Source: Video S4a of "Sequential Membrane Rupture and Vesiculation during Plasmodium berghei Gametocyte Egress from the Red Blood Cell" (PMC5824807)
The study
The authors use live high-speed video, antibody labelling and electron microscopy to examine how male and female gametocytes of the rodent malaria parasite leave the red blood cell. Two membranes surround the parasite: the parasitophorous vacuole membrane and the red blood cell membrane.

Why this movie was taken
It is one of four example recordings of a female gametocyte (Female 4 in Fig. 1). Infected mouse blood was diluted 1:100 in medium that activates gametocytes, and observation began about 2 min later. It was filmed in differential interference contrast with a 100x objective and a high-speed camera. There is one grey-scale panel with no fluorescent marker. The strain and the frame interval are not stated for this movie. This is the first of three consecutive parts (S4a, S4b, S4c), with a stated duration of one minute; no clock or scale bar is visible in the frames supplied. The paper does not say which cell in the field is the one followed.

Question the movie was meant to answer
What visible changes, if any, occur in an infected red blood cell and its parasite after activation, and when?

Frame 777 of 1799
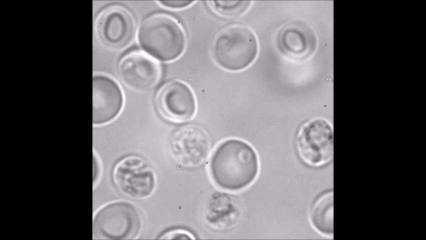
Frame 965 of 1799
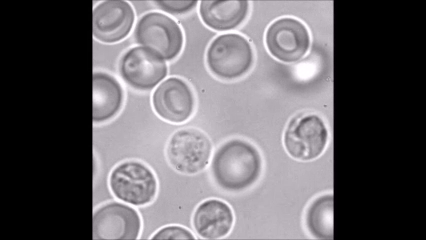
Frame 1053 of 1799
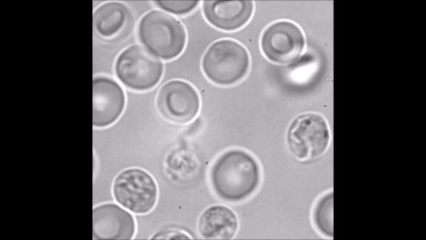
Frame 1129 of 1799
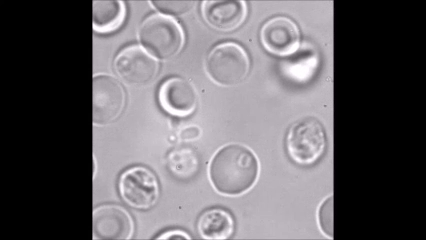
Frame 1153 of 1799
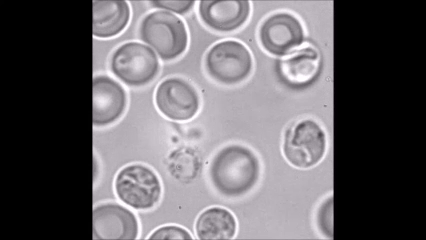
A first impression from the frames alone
One-sided opening of a single infected cell, starting as a dark puff at one pole. The cell is round and closed at frames 965 and 975. At frame 1027 a compact dark puff sits on one pole while the rest of the outline is still round. By frame 1053 the puff has become a curved streak with a separate rod near the red cell above, and the cell has moved the opposite way. No neighbour changes at the same time and the change does not reverse with focus, unlike every other apparent change in this part. Inference: the enclosing membrane gave way at one spot rather than dissolving all round, so a single pore or weak point probably set the timing and direction. The frames cannot show whether it was the host membrane, the vacuole membrane or both.

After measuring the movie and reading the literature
Malaria parasite's host cell opens at one spot
About 34 seconds into the film one swollen infected red cell squirts a string of material from a single visible spot and recoils the other way, which the authors already report and illustrate with this very moment.

A female malaria gametocyte must break two membranes, the vacuole around it and the red cell outside, to become a free gamete. The reader saw the pale granular cell open on one side near frame 1027 and inferred that one weak point set when and where.

What cannot be tested comes first: there is no label in this cell, no third dimension and no perturbation, so membrane identity, hidden openings and the cause of the timing are beyond this film.

The event itself, in 1 of 1 opening cell, is real. The outline is closed at 1024 and carries a dark plug at 1027. The darkest pixel above the cell fell from a baseline of +11.7 (SD 6.6, 42 frames) to -23.9. The material is continuous with the rim, lengthens outward, then splits into a rod and a stub. The cell moved 13 px away from the plume between 1024 and 1036; the largest shift in 77 earlier windows was 7 px. Adjacent red cells moved 1-3 px and the left granular cell about 5. Earlier focus changes gave no plume.

One measurement counts against certainty. An automatic rim scan flagged only the plume's angle at onset, but it also flagged some angle in 59 of 82 earlier frames and the plume's own angle in 10. That only one place opened therefore rests on the images by eye, and a small or hidden second opening is not excluded.

One of five other movies opened repeats the ejection clearly (S1). S2 shows the whole gamete sliding out instead; S3 gave no puff and S6 no resolved opening; S4b starts too late.

The best explanation is that the red cell membrane opened at one place and expelled vesicles of the already broken vacuole membrane. The identity comes from the paper: it marks such vesicles inside this cell 11.87 s earlier, and labelled images of other cells show vesicles leaving, or the membrane open, at one point.

It is not new. Fig. 1o is this cell at 34.47 s, captioned 'Expulsion of PVM vesicles through a single pore'. The abstract, discussion and model say the same for the authors' 56 events. Comparable single openings are reported in P. falciparum. Only the recoil's size was not met in what I read, in one cell and as an expected consequence. Low interest.

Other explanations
1) Debris drifting past: about 0.02. Against: grows outward from the rim, and the cell recoils beyond all 77 earlier windows.
2) Focus or display artefact: about 0.01. Against: earlier focus changes give no puff, dust is steady, pieces persist.
3) Several openings at once: about 0.07. By eye only one; but out-of-plane sites and the sector beside the right red cell are unscored and the rim scan is too noisy to exclude a small second one.
4) An emerging flagellum: about 0.02. Against: it becomes a rod and a stub that stay nearby, unlike the flagella in Fig. 2c,i; the paper calls this cell Female 4.
5) Vacuole rather than host membrane giving way now: about 0.05. Against: the paper marks vacuole vesicles inside this cell 11.87 s earlier. For: no label here.

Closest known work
Nearest: PMC5824807 (opened, the source): same cell, same moment, same conclusion; only the size of the recoil is left as unreported in what I read.
PMC8853644 (opened at passages): P. falciparum male gametocytes leave by a 'frequently singular pore' in the red cell membrane; different species and sex.
PMC13183284 (opened at passages): P. falciparum schizonts, vacuole membrane ruptures at a single site and widens; different stage and membrane.
The source cites earlier single-pore and curling work in P. falciparum merozoites and gametocytes (its refs 30, 31); not opened.

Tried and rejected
First tracker: window cut the cell off and caught the upper red cell; discarded. Automatic rim-sector scan: demoted after its baseline showed flags in 59 of 82 frames, 10 of 82 at the plume's own angle. Granule centroid: biased by masking near neighbours, and it dipped the other way at 1027-1030 before moving down, so the circle fit is used for displacement. Fitted horizontal position after 1033 is unreliable (185-189 px against about 182 by eye), so only vertical shift is claimed. Halo loss not claimed as leakage, because focus alters it. Finer sampling of S3 and S6 did not add a repeat.

